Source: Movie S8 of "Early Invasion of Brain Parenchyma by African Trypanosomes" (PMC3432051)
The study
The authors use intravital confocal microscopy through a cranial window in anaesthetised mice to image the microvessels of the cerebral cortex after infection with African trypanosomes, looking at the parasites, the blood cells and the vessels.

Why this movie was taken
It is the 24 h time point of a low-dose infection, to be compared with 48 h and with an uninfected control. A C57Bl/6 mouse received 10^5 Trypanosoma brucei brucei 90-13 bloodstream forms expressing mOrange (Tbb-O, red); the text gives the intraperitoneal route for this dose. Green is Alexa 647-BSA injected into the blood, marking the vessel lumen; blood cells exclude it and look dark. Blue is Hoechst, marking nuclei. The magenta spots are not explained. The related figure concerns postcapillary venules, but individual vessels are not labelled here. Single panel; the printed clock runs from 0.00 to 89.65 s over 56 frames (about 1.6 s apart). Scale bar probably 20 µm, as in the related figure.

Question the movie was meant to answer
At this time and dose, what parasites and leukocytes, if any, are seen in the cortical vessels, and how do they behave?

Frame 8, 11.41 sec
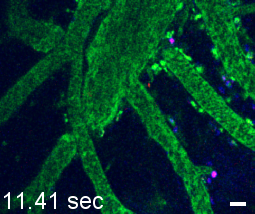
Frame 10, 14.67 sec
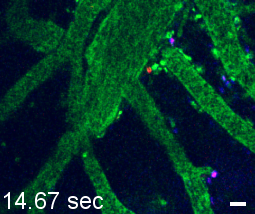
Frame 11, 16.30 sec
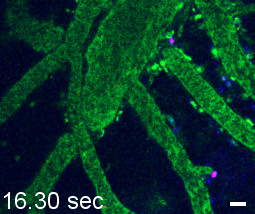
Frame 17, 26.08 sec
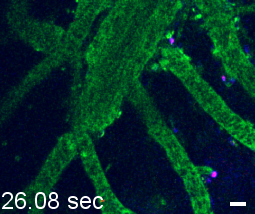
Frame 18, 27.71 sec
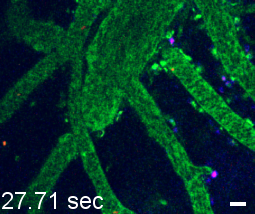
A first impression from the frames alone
Two parasite passages through the same pair of sites outside the large vessels, in the same order, about 70 s apart. Frames: an mOrange body lies just outside the lower-right branch at 11.41 s and beside the tracer-rich cells at 14.67 s. The notes record the same order about 20 µm apart near 85 and 86 s, and the second site is shown at 86.39 s. Sparse passing cells would not be expected to pick the same pair of sites twice. A thin albumin-labelled strand with a dark core joins them. Inference: a slow capillary or connecting vessel is likeliest, with a perivascular or meningeal channel as the alternative. At 24 h and low dose, a preferred slow route is worth separating from early extravasation.

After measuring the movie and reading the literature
Parasites pass twice through one thin capillary
In two episodes about 70 s apart, trypanosomes appeared first at the lower and then at the upper end of one thin dye-filled strand, which looks like an ordinary perfused capillary rather than a route out of the blood.

Some limits come first. The movie has no depth, no vessel-wall label and one image every 1.6 s. It cannot prove a lumen, follow one parasite between two points or show a preferred route.

What is seen is clear. Red bodies appear at a lower spot in frames 8, 9 and 53 and at an upper spot in frames 9, 10 and 54, out of 56; both spots otherwise stay near background. Each of the three lower sightings is followed one frame later by an upper one. The reader missed that both spots are occupied in frame 9, so the first episode probably involved two parasites. Shuffling gives p from 0.011 to 0.00004 according to strictness, but the test was post hoc and rests on two episodes.

The spots are two ends of a thin albumin-labelled strand, continuous in the average image and of capillary width if the scale bar is 20 µm. With parasite frames removed, its core flickers more than 99.7% of pixels of similar brightness, as expected if blood cells and plasma alternate. Adjacent segments brighten together: one pair clearly exceeds its distance-matched limit, the other only just, and the two ends do not. Flicker alone is not diagnostic, because another thin vessel that carried a parasite scores low and some tracer-rich cells score higher.

The rest of the field supports the reading. None of 86 red detections is centred in dark tissue, nor any at two looser thresholds, although the detector recovered a pasted parasite there every time. It would miss a motionless body; the only static red objects are three magenta spots elsewhere. A parasite that the paper calls extravascular, in Movie S6, is present in all 50 frames, unlike these brief visits. A dye-filled perivascular space remains possible, since Fig 5 shows one holding parasites at 48 h and a higher dose.

Intermittent parasites in thin vessels are ordinary: six segments in S6, S7 and S9 contained red in 17 to 49 of 50-56 frames. A fixed tube crossing the focal plane would produce repeated sightings at fixed places. Speed (about 12 µm/s) and direction are inferred.

The paper does not mention this strand; Fig 7 shows the field without marking it. It does report parasites in capillaries (Figs 3, 6) and no extravascular ones by live imaging at this dose and time. Later mouse and zebrafish studies agree that parasites are seen inside small vessels. I commit to a capillary at about 90%. The observation holds, the reader's likeliest reading is right, and it is of low interest.

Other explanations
(a) Perivascular or meningeal channel, about 7%. For: tracer-rich cells sit beside the upper site, and Fig 5 shows that dye and parasites can both fill a perivascular space, though at 48 h and 10^6, so being in dye does not exclude it. Against: frame-to-frame core flicker, narrow tubular shape, and parasites gone within one or two frames.
(b) Extravasation into tissue here, about 1%. Against: 0 of 86 detections in dark tissue; a parasite the paper calls extravascular in S6 is present in 50 of 50 frames, unlike these.
(c) One long or dividing parasite covering both sites in frame 9: the span is about 22 px (27 µm) against 15-20 µm in the paper, with no red in rows 74-78. Unlikely, and it would not change the vessel reading.
(d) Chance reuse of unrelated places or image artefact, about 2% together: positions repeat within 2 px and no frames are duplicated.
(e) A preferred slow route is not a rival but an extra claim. Two episodes in 90 s (5 of 56 frames) cannot establish preference; untested.

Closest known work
Nearest: PMC3432051, the source paper (opened). Same: Tbb-O parasites inside cortical capillaries of live mice (Figs 3, 6). Differs: those are at 48 h, with more parasites and leukocyte blockage. Left as new: only the undescribed detail that one strand in S8 carried parasites in two episodes at 24 h and low dose.
PMC4400075 (opened, passages): mouse two-photon imaging; only intravascular parasites in the superficial parenchyma, extravascular ones in the meninges usually from about 11 days. Same: parasites in vessels at parenchymal depth. Differs: later times, thinned skull.
PMC6759355 (opened, passages): T. carassii in zebrafish; at low parasitaemia most readily detected in small to medium vessels with reduced flow, and pushed along one-cell-wide capillaries. Same principle; differs in parasite species and host.
PMC3749981, PMC5217973: seen in search results only, not opened.

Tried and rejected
Red in dark tissue: 0 of 86, 0 of 110 and 0 of 149 detections at three thresholds; static red search found only three magenta spots. Flow direction from green lag: no usable answer. Lag analysis of the S9 capillary failed because the clock crossed the rows, replaced by occupancy counts. Plain temporal variance separated strand and cells poorly, replaced by frame differences. The first correlation null used 12 px spacing and was too lenient for 6-7 px pairs; redone at matched distance. My earlier statement that flicker separates capillaries from cells was too broad and is withdrawn. Searches for a preferred capillary route found nothing closer.

